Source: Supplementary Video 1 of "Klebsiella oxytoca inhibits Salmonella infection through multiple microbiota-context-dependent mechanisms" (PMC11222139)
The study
The authors use co-cultures, bacterial mutants and mouse models to ask how the gut bacterium K. oxytoca affects Salmonella, including the part played by its toxins, tilimycin and tilivalline.

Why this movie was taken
To follow single Salmonella cells (strain LT2 carrying an sfGFP plasmid) in a microfluidic mother machine, one block of narrow dead-end traps (30 µm long, 1 µm wide) beside a flow channel. Cells get fresh tryptone-lactose broth (TLB) for about 3 h, then sterile-filtered, toxin-containing spent medium from wild-type K. oxytoca MK01 for 4 h, then fresh TLB again. Phase contrast (grey) shows the cells; red is a dye (STAR RED maleimide) added to the fresh TLB to mark the medium switches. The top label names the medium. One frame per 5 min at 37 °C; clock, read as h:min, 00:00 to 15:40. Scale bar 10 µm. A companion movie uses spent medium from a toxin-deficient mutant.

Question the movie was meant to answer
How do the growth, division and shape of individual Salmonella cells behave before, during and after exposure to this spent medium?

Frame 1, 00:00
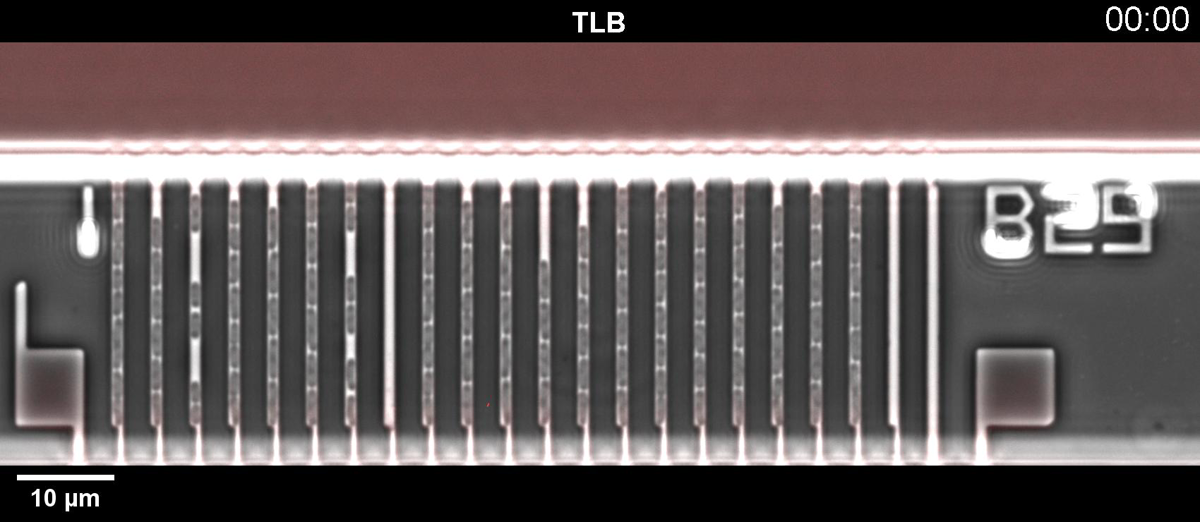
Each trap holds a single file of Salmonella, normally all descended from a mother cell at the closed end. Nutrients diffuse in from the flow channel. As each rod elongates, FtsZ assembles a division ring at midcell and the cell splits, while growth pushes the daughters toward the open end, where the flow carries them off. Cell length therefore reports the balance between elongation and division, and movement along the file reports growth.

The coming spent medium will test that balance. From other work, tilimycin alkylates DNA and kills or inhibits many gut bacteria, whereas tilivalline stabilises microtubules in host cells and had no effect on gut bacteria (PMC9613472, PMC11581169). DNA damage in enteric bacteria typically induces the SOS response, whose inhibitor SulA blocks FtsZ, so cells could elongate without dividing. Spent medium is also depleted and altered by growth, which is why the toxin-deficient companion matters.

For now the cells are in fresh TLB, confirmed by the dye in the channel. Most traps hold files of short rods, from about 2.5 µm (newborn) to 5 µm (predivisional), with regular bright junctions between neighbours, as expected if division is keeping pace with elongation. No filaments or swollen cells stand out. A few traps are empty or partly filled, leaving some cells room to grow. One frame cannot give a growth rate; this is the morphological baseline.

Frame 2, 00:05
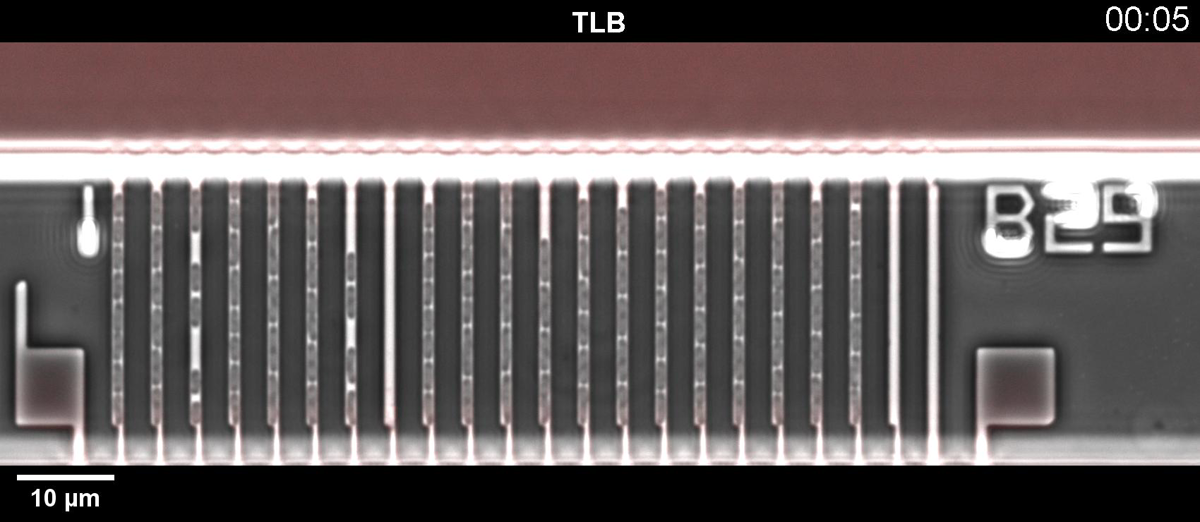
Salmonella is growing fast in fresh TLB, and division is keeping pace. Files stretch away from their closed ends by about 14% in 5 min, almost equally in every trap, and isolated rods with free space lengthen by a similar fraction. If sustained, that implies a mass doubling time of about 27 min, although this is only one interval.

At the closed end of one partly filled trap, a cell of about 4.5 µm with a faint mark at midcell resolves into two rods of about 2.5 µm with a clear space between them. This is what symmetric FtsZ-driven septation would produce. Elsewhere in the partly filled traps, touching neighbours move apart, probably sisters completing separation. Several files lose their outermost cells, presumably to the flow, so a receding file end here means washout, not shrinkage.

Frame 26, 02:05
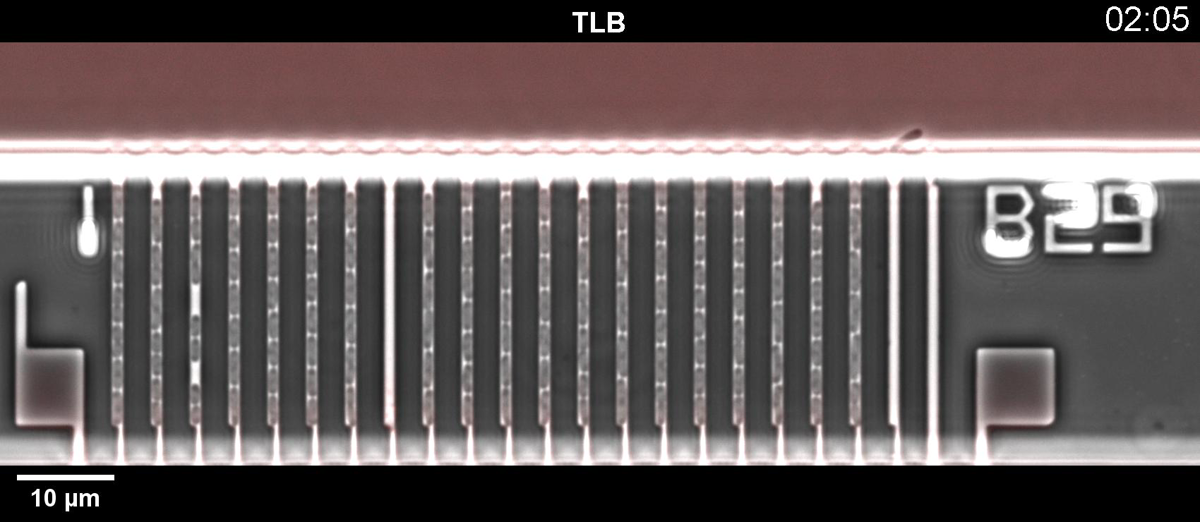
Salmonella is in steady-state growth: each filled trap stays full because new growth at every position pushes older cells out into the flow. Over two hours the files keep closely spaced septa, rods stay within the baseline length range, and no filaments or swollen cells appear. The files stretch by about 13% every 5 min whenever sampled, a doubling time of about 28 min, so septation has stayed matched to elongation across about four and a half generations.

One sparsely filled trap gives an independent rate. Its cells extended their combined length about 1.6-fold between 00:05 and 00:25, which agrees if none escaped, and had closed their gaps by about 00:40.

The other gappy file never fills in this interval, although its cells divide and, between losses, lengthen about as fast as the rest (12–13% in 5 min). Slow growth therefore does not explain its gaps. Its loose cells probably drift or swim out without needing a push from behind, so losses roughly balance births. The vacant traps remain uncolonised. This stable baseline, in fresh TLB throughout, makes a later change easier to attribute to the switch.

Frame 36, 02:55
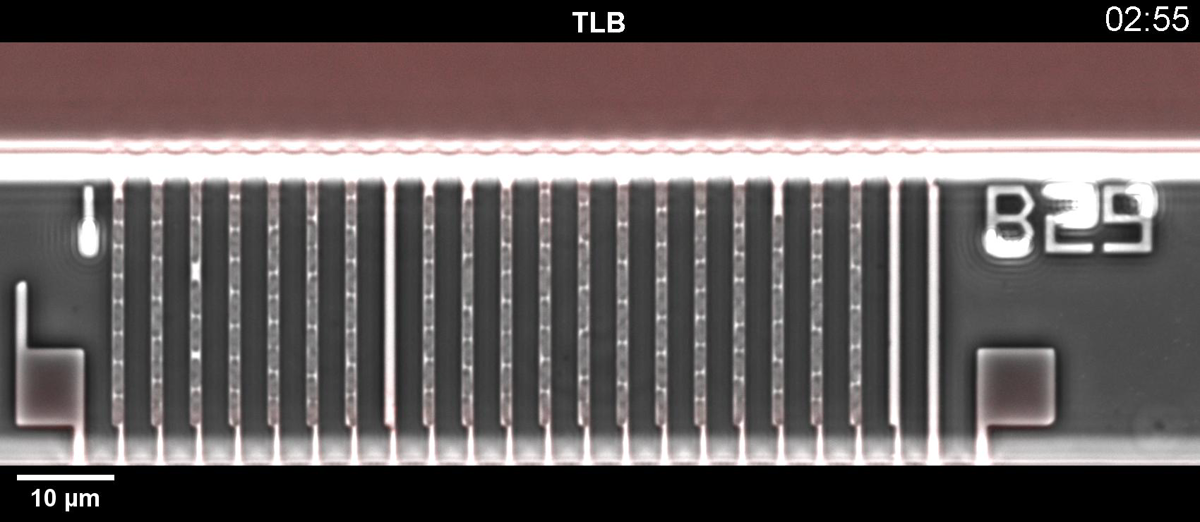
Salmonella remains in balanced growth and division up to the end of this interval, still in dye-marked TLB. For nearly two more generations at the steady rate of about 13% per 5 min, the filled files keep regular septa and rods of baseline length. Their open ends recede and refill repeatedly as outer cells are lost and replaced by growth from behind.

In the gappy file the gaps travel outward between 02:05 and 02:30, and the cells behind the outermost gap nearly double in combined length, again suggesting a doubling time of roughly 25–30 min if none slipped past. The file is almost continuous at 02:45, before gaps reopen by 02:55. Loosely held cells probably slide apart when outer cells leave.

A cell lodged at the channel edge at 02:05 is gone by 02:15, probably carried off by the flow. Spent medium has not visibly arrived, so this remains the pre-exposure baseline.

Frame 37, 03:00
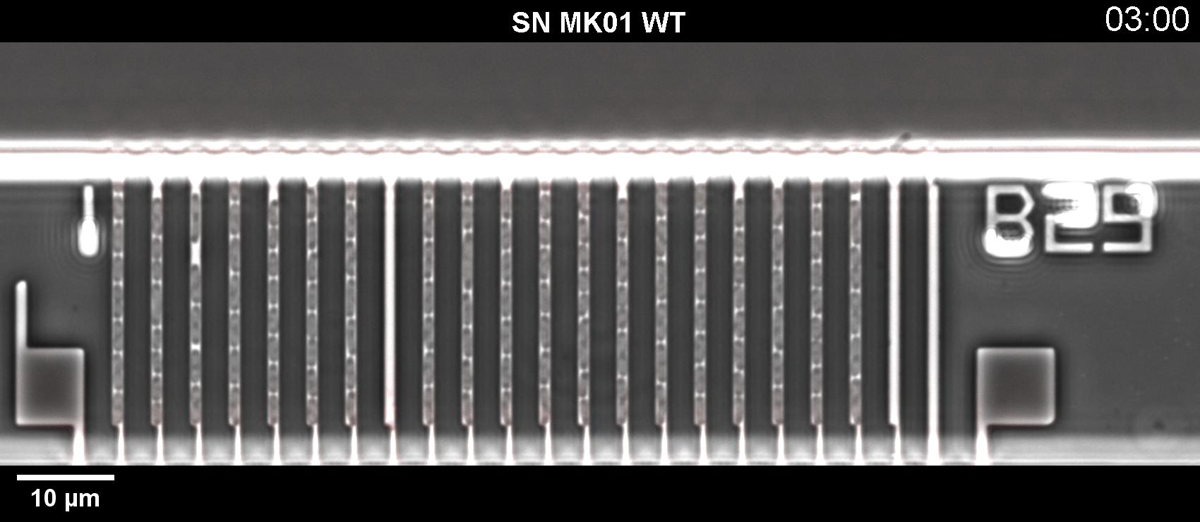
Salmonella has now been switched to K. oxytoca spent medium, but its growth and shape have not yet visibly responded. The dye has left the flow channel, so fresh TLB was replaced at some point in these 5 min. Small molecules should diffuse down a 30 µm trap within seconds, or somewhat longer around packed cells, so the mother cells have probably met the new medium too. The dye's disappearance does not itself measure toxin reaching them.

The cells still elongate: in the gappy file, the cells behind the outer gap extend by roughly 10%, pushing it toward the mouth, close to the earlier rate. Much of that growth may predate the switch. Rods elsewhere keep baseline lengths and regular septa, while some files lose outer cells as before.

This silence is expected even if tilimycin is already alkylating DNA. SulA would need to accumulate before blocking FtsZ, and visible filaments would take further elongation. Nutrient depletion could instead slow elongation without filamentation.

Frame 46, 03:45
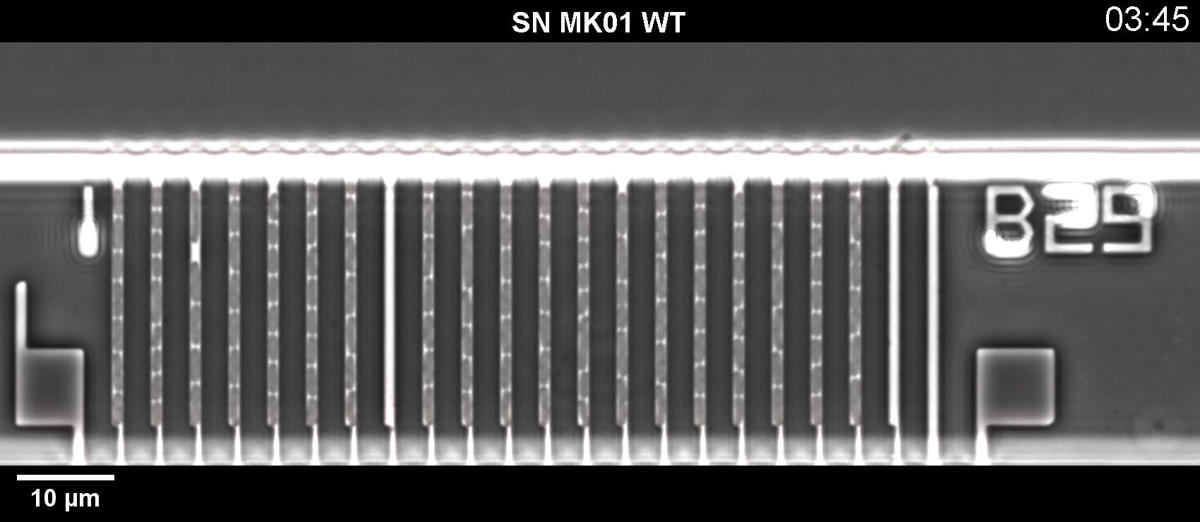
Salmonella stops elongating almost at once in the spent medium. Between 03:00 and 03:05 the files stretch by only about 1%, against about 14% in the 5 min before, and from then on by a few tenths of a percent per frame or less. Junctions near the trap mouths drift only about 0.1 µm in the last 25 minutes, nearly one earlier doubling time. The gappy file's outer gap stays put, although growth at the previous rate would have pushed it out of the trap.

The cells remain short, intact rods at baseline length, with no filaments, swelling or lysis. This is not the pattern of a division block alone, in which cells would keep lengthening. The toxin-deficient companion stops just as abruptly and as completely, so the halt does not need the toxins. It fits a nutrient downshift: K. oxytoca has probably consumed the easily used amino acids and peptides, and acid or other products may add to the inhibition. In other enteric bacteria, such shifts raise ppGpp and curb ribosome synthesis.

Tilimycin could still be damaging DNA unseen, since SulA cannot produce filaments without elongation.

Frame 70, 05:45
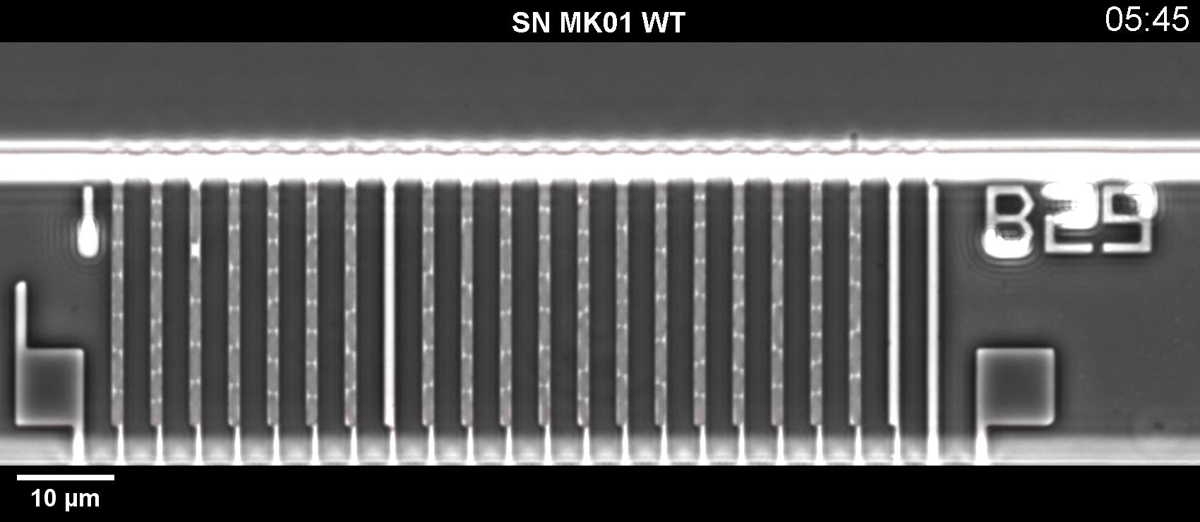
Salmonella stays close to arrested for these two further hours in spent medium. It is not completely still: individual cells lengthen by about 4% in two hours, junctions near the mouths creep outward by about 0.7 µm, and the gappy file's outer gap narrows from about 2.1 to 1.4 µm. The earlier rate would have allowed about four doublings. The cells remain short, phase-dark rods without new septa, filaments, bulges or obvious ghosts, so widespread lysis is unlikely, but these images cannot tell dormant cells from dying ones.

A difference from the toxin-deficient companion now begins. There the cells creep just as slowly at first, but from about 05:00 they speed up, reaching roughly 8–9% per hour by 05:45, probably because they have adapted to the nutrients that remain. Here no such upturn appears. That points to something made only by the toxigenic strain holding the cells back, although two batches of spent medium could also differ in what is left.

Tilimycin adducts may be accumulating silently. From other work, SOS is induced mainly when replication forks stall at lesions, and starved cells initiate little replication. Damage could therefore be revealed when growth resumes: filaments in fresh TLB would point to lesions, whereas regrowth of normally dividing rods would fit a reversible arrest.

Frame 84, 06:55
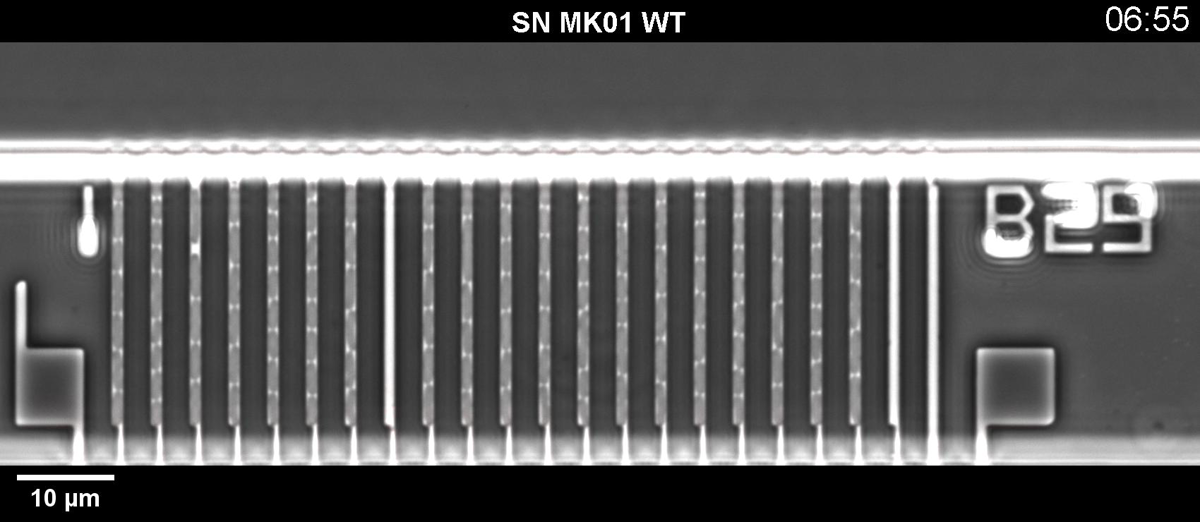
Salmonella remains nearly arrested to the end of this interval, after nearly four hours in spent medium. Across these 70 minutes individual cells lengthen by only about 1.5% and junctions near the mouths move by about 0.3 µm. The gappy file's outer gap persists, narrowing slightly from about 1.4 to 1.1 µm, although the earlier rate would have allowed about two and a half more doublings. The rods show no new septa, filaments, swelling or obvious lysis. A dark body at the channel edge, probably a lodged cell, disappears between 06:30 and 06:40. The flow most likely carried it off, since the file beneath it does not move.

The whole population behaves alike, with no file escaping. In the toxin-deficient companion every file lengthens by about 12% over the same 70 minutes, so adaptation to spent medium is possible and is what these cells fail to do. Tilimycin is a good candidate for blocking it, perhaps by damaging the DNA they would need to transcribe, but neither damage nor viability is visible here. Cells that resume growth in fresh TLB will have to replicate any damaged chromosomes, so lag, filamentation or failure to regrow there will be the informative readouts.

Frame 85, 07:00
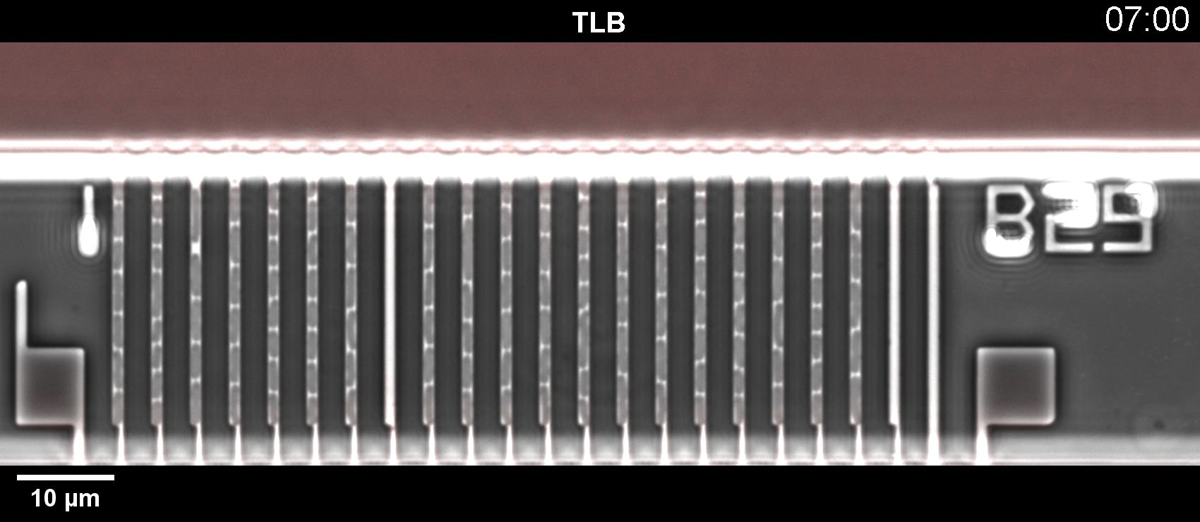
Salmonella has been returned to fresh TLB but has not visibly resumed growth. The dye is back in the flow channel, so the medium changed at some point in these 5 min and the cells may have had only seconds to minutes of renewed nutrients. Junctions between cells keep their positions, even near the trap mouths, where growth from the whole file would add up, and the gappy file keeps its outer gap. The rods remain short and intact, with no new septa or filaments.

An obvious response within this one frame is not expected: cells in the toxin-deficient companion have also lengthened by only about 1% at the same moment, no faster than they were already growing. In other enteric bacteria, recovery from starvation requires ppGpp to fall and ribosome synthesis to restart. The flow should now remove free tilimycin and inhibitory products, but any DNA adducts would remain until repaired. If replication restarts before repair is finished, forks could stall and SOS induction could hold back division. This frame therefore marks the start of the recovery test, without yet separating reversible arrest from lasting damage.

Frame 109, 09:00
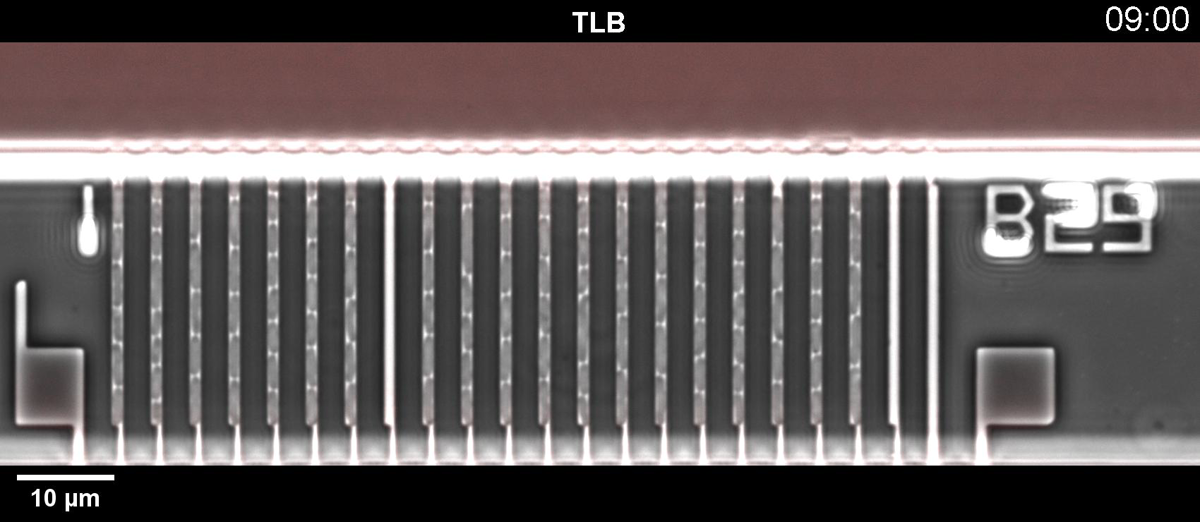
Salmonella recovers only very slowly in fresh TLB. Nothing moves for about 15–20 min. From about 07:20 the junctions creep toward the mouths, by about 2 µm at the outermost traceable junctions by 09:00 and 3.6 µm in the fastest file. Individual cells lengthen by about 9% in two hours, against more than four doublings possible at the earlier rate. The gappy file's outer gap, about 1.1 µm at the switch, almost closes by about 08:20. One file loses its outermost cell by 09:00, and rod-like bodies, probably escaped cells, lodge at the channel edge.

Nutrient starvation alone cannot explain this. In the toxin-deficient companion the cells lengthen by 5% within the first 5 min of fresh TLB and are back to about 13% per 5 min by 08:00. The toxigenic medium therefore leaves a lasting handicap. Tilimycin adducts might obstruct transcription as well as replication: pyrrolobenzodiazepines, its chemical class, can inhibit RNA polymerase (PMC4824457).

The response is uneven. The two fastest cells lengthen by a quarter to a third, from about 3 to nearly 4 µm, still within the baseline range, so a SulA division block is not yet testable. In two traps a cell's contents abruptly darken and draw back from one end, at about 08:00 and 08:40. This resembles plasmolysis and may mark a sudden loss of turgor, but neither cell lyses.

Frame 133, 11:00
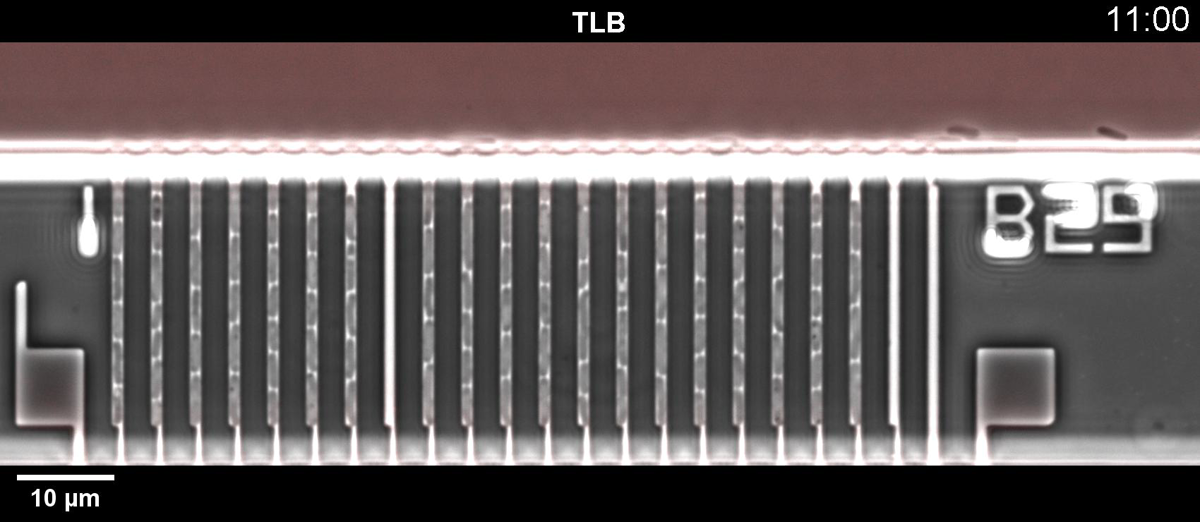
Salmonella as a population is slowing down again four hours into fresh TLB, but a few cells now grow into filaments. The typical cell lengthens by only about 3% in these two hours, and the files' stretching falls from about 4% to 2% per hour.

One cell near a trap mouth does the opposite. It was 2.8 µm when fresh TLB returned, 3.8 µm at 09:00, and stretches to about 7.5 µm by 10:05, doubling in roughly 50 min at its fastest, with no junction appearing inside it. It then reaches the mouth and the file behind it stops moving. A mother cell in another trap lengthens from 3.9 to 5.5 µm, also undivided. Elongation without septation is what an SOS-induced SulA block would produce, and in other work tilimycin induces the SOS gene recA in E. coli (PMC9613472). SOS is not measured here.

Five files lose outer cells between 09:20 and 09:50 and another at 10:45. Several take more than half an hour to refill, and one vacated at 09:30 has still not done so at 11:00, whereas before exposure such gaps closed within minutes.

From about 10:10 the contents of a cell in each of three traps abruptly condense, leaving bright bays at a pole or midcell. One such cell refills by about 10:50, so this looks like reversible turgor loss rather than lysis. Other cells show small dark spots of unknown nature.

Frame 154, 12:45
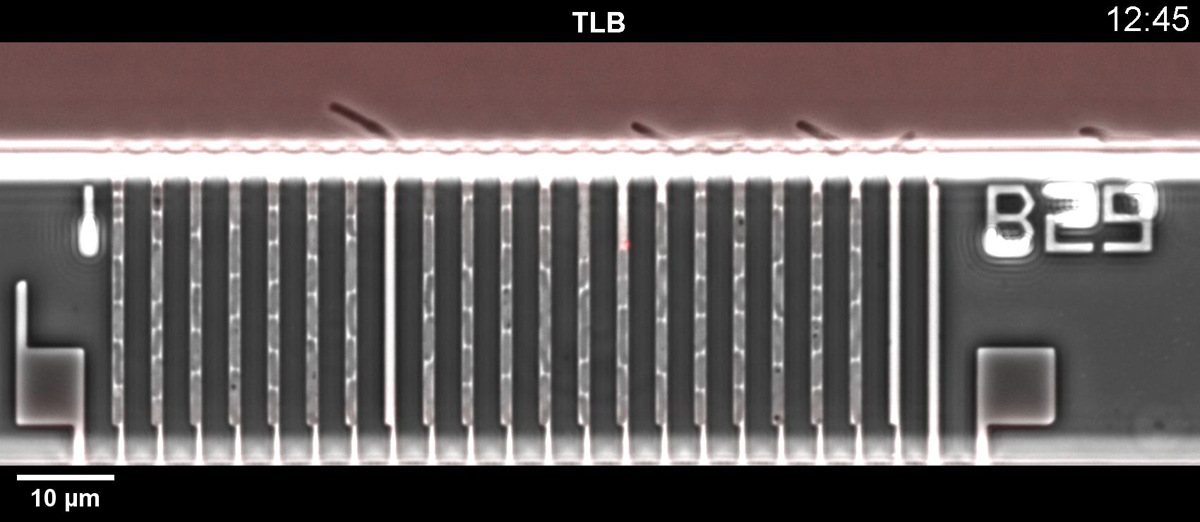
Salmonella now splits into three fates: most cells barely grow, a few filament strongly, and one probably lyses. The typical cell lengthens by about 1% in this interval. In one file, however, a mid-trap cell of 5.3 µm at 11:00 accelerates from about 11:30 and reaches nearly 11 µm by 12:45, doubling in roughly 75 min and pushing its outer neighbours out of the trap. No junction forms along it. The mother cell of another trap grows from 5.5 to 9 µm, also undivided and with small dark spots. These are genuine filaments, about twice the longest baseline cells, and they fit a SulA-type division block after tilimycin damage. Rods of roughly 7–8 µm at the channel edge agree.

The first likely lysis comes between 11:35 and 11:40. An elongated cell filling the outer 7 µm of one file vanishes in a single frame, leaving a faint haze and then a growing focus of STAR RED maleimide at the exposed edge. The dye reacts with thiols, so the residue is probably protein from the burst cell stuck to the trap, although part of the cell may have been washed out. The vacated stretch is not refilled by 12:45. The next cell inward, whose contents had been condensed around bright bays since about 10:25, fills out again within 15 min and stays intact.

Persistent dark spots in several files could be condensed cytoplasm or inclusions.

